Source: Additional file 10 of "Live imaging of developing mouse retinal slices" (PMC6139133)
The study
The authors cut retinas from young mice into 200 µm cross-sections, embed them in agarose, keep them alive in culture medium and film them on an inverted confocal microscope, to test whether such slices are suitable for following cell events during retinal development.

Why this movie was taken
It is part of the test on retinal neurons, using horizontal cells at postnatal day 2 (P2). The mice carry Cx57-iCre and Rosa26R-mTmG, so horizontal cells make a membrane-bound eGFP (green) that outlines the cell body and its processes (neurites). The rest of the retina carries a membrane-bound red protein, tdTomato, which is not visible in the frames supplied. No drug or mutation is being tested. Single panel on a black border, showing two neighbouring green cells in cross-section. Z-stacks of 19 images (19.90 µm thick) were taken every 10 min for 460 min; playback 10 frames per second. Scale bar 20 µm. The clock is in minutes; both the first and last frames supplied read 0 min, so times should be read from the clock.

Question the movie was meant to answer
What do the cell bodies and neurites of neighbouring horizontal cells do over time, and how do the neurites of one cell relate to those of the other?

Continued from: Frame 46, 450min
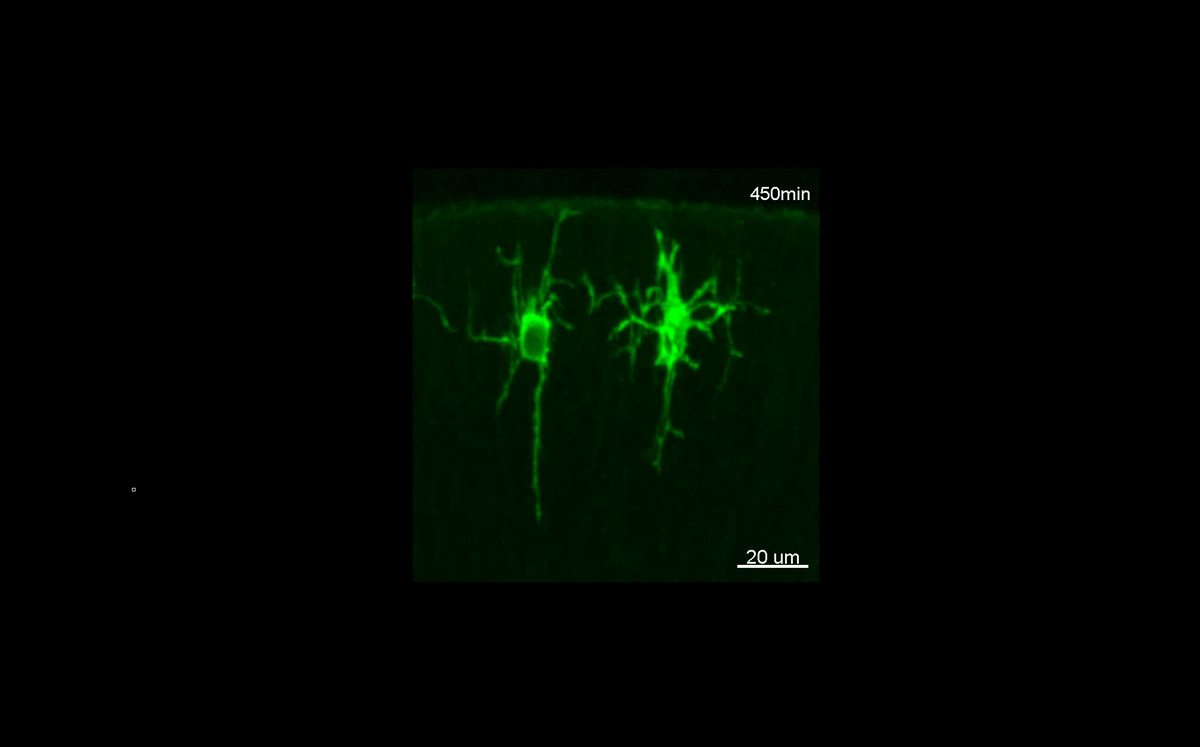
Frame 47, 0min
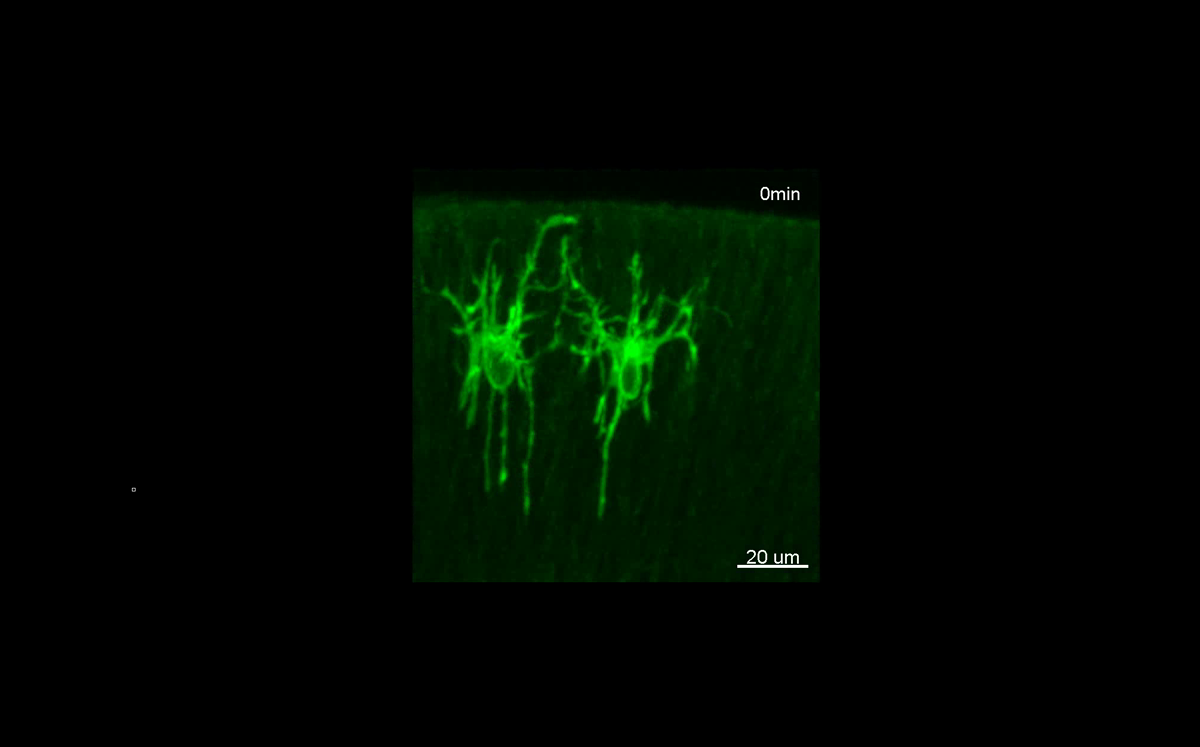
The recording has returned to its start, with the clock at 0 min, so the retracted processes have not regrown. Set against 450 min, this frame shows the net outcome of the remodelling.

Both horizontal cells end roughly 8–10 µm nearer the retinal edge, though the right cell body is hard to delimit. Their spacing changes little (about 37 to 39 µm), and their shared sideways shift of about 9 µm is slice movement: in the wider recording of this slice, the surrounding retina at their depth moves sideways by about as much. The apical surface itself stays level, so the apical movement could be late positioning toward the future outer plexiform layer, although compaction of the slice may supply up to about 3 µm of it.

The left arbor becomes sparser: three long basal neurites give way to one dominant and one shorter process, and many apical branches disappear. The right cell loses basal depth but keeps branched lateral arms. The initial fine meshwork between them becomes a visible gap, consistent with selective pruning of exploratory neurites. Contact repulsion remains possible but unproven, and imaging stress or changed sampling depth could add to the apparent loss.

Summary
Young horizontal cells test their surroundings with neurites that grow, branch and withdraw, probably through local actin and microtubule remodelling. At 0 min, both cells have multipolar arbors with long apical and basal neurites, and fine branches overlap between them. From 20 to 160 min, individual branches change length largely independently, even when they share a parent; a lateral link forms between the cells by about 80 min and lasts. By 200 min, basal neurites of both cells have withdrawn and both cell bodies have shifted apically; the left body drops most of the way back by 250 min and rises again between 380 and 410 min. The link thins from 210 min and is broken by 250 min. The cells approach again at 320–340 min, separate by 390 min, and the left cell sends out a new twig by 450 min. The left cell's main basal neurite regrows, while the right cell's recovers only partly. Both cells end roughly 8–10 µm nearer the retinal edge with fewer exploratory branches. This looks like selective pruning, although slice compaction, changing sampled depth or imaging stress could contribute. Many clock steps repeat the previous image, so times are good to about 10 min. The final frame is the movie's start again.

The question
The movie answers this partly. Both cell bodies keep roughly the same spacing (about 37–39 µm) while moving modestly toward the apical edge, and their neurites turn over within tens of minutes (0, 100, 270 and 410 min). Neighbouring neurites overlap or meet for a long time (80–240 min), lose that link (250–270 min), approach again (320–340 min) and separate again (390–410 min). In the authors' padded territory outlines of the same cells (Additional file 12), overlap is largest at 70–80 min, falls to about a quarter of that by 220–250 min, nearly vanishes at 390–440 min and returns slightly at 450–460 min. The relationship is therefore dynamic, with neither immediate avoidance nor permanent attachment. The movie cannot show whether membranes truly touched, or whether contact caused withdrawal, because a projection flattens depth, both cells carry the same label, and only one pair was followed.

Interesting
1. The left cell keeps a neurite tip at the retinal edge at 0, 270 and 410 min while its body ends about 8 µm nearer that edge. The tip may be anchored and help pull the body. The body's sideways shift of about 9 µm is no evidence for this, because the slice shears: the retina moves about 5 µm near its surface, 9 µm at the cell bodies and 13 µm deeper. The body also drops back at 210–250 min with the tip still at the edge. Confidence is low. Laser-cutting the shaft and measuring recoil and later body movement would test this.

2. A process enters beside the left cell from about 120 min; the wider recording (Additional file 9) shows that it belongs to a third horizontal cell. The left cell's outer lateral neurite ends in a loop by about 300–340 min, still curled a few micrometres from that process's tip at 410 min, and opens to a hook by 420–450 min. This may be a turning response to a second neighbour. Confidence is low. Two-colour sparse labelling with faster, depth-resolved imaging could test it, with ablation of the neighbour.

3. Basal neurites of both cells retract together by 200 min, then recover unequally, while the third cell keeps its basal process at 160–240 min. A slice-wide stress is therefore less likely than a cue local to the pair, or coincidence. Confidence is low to moderate. Imaging calcium, more distant cells and light-dose controls would help separate these.

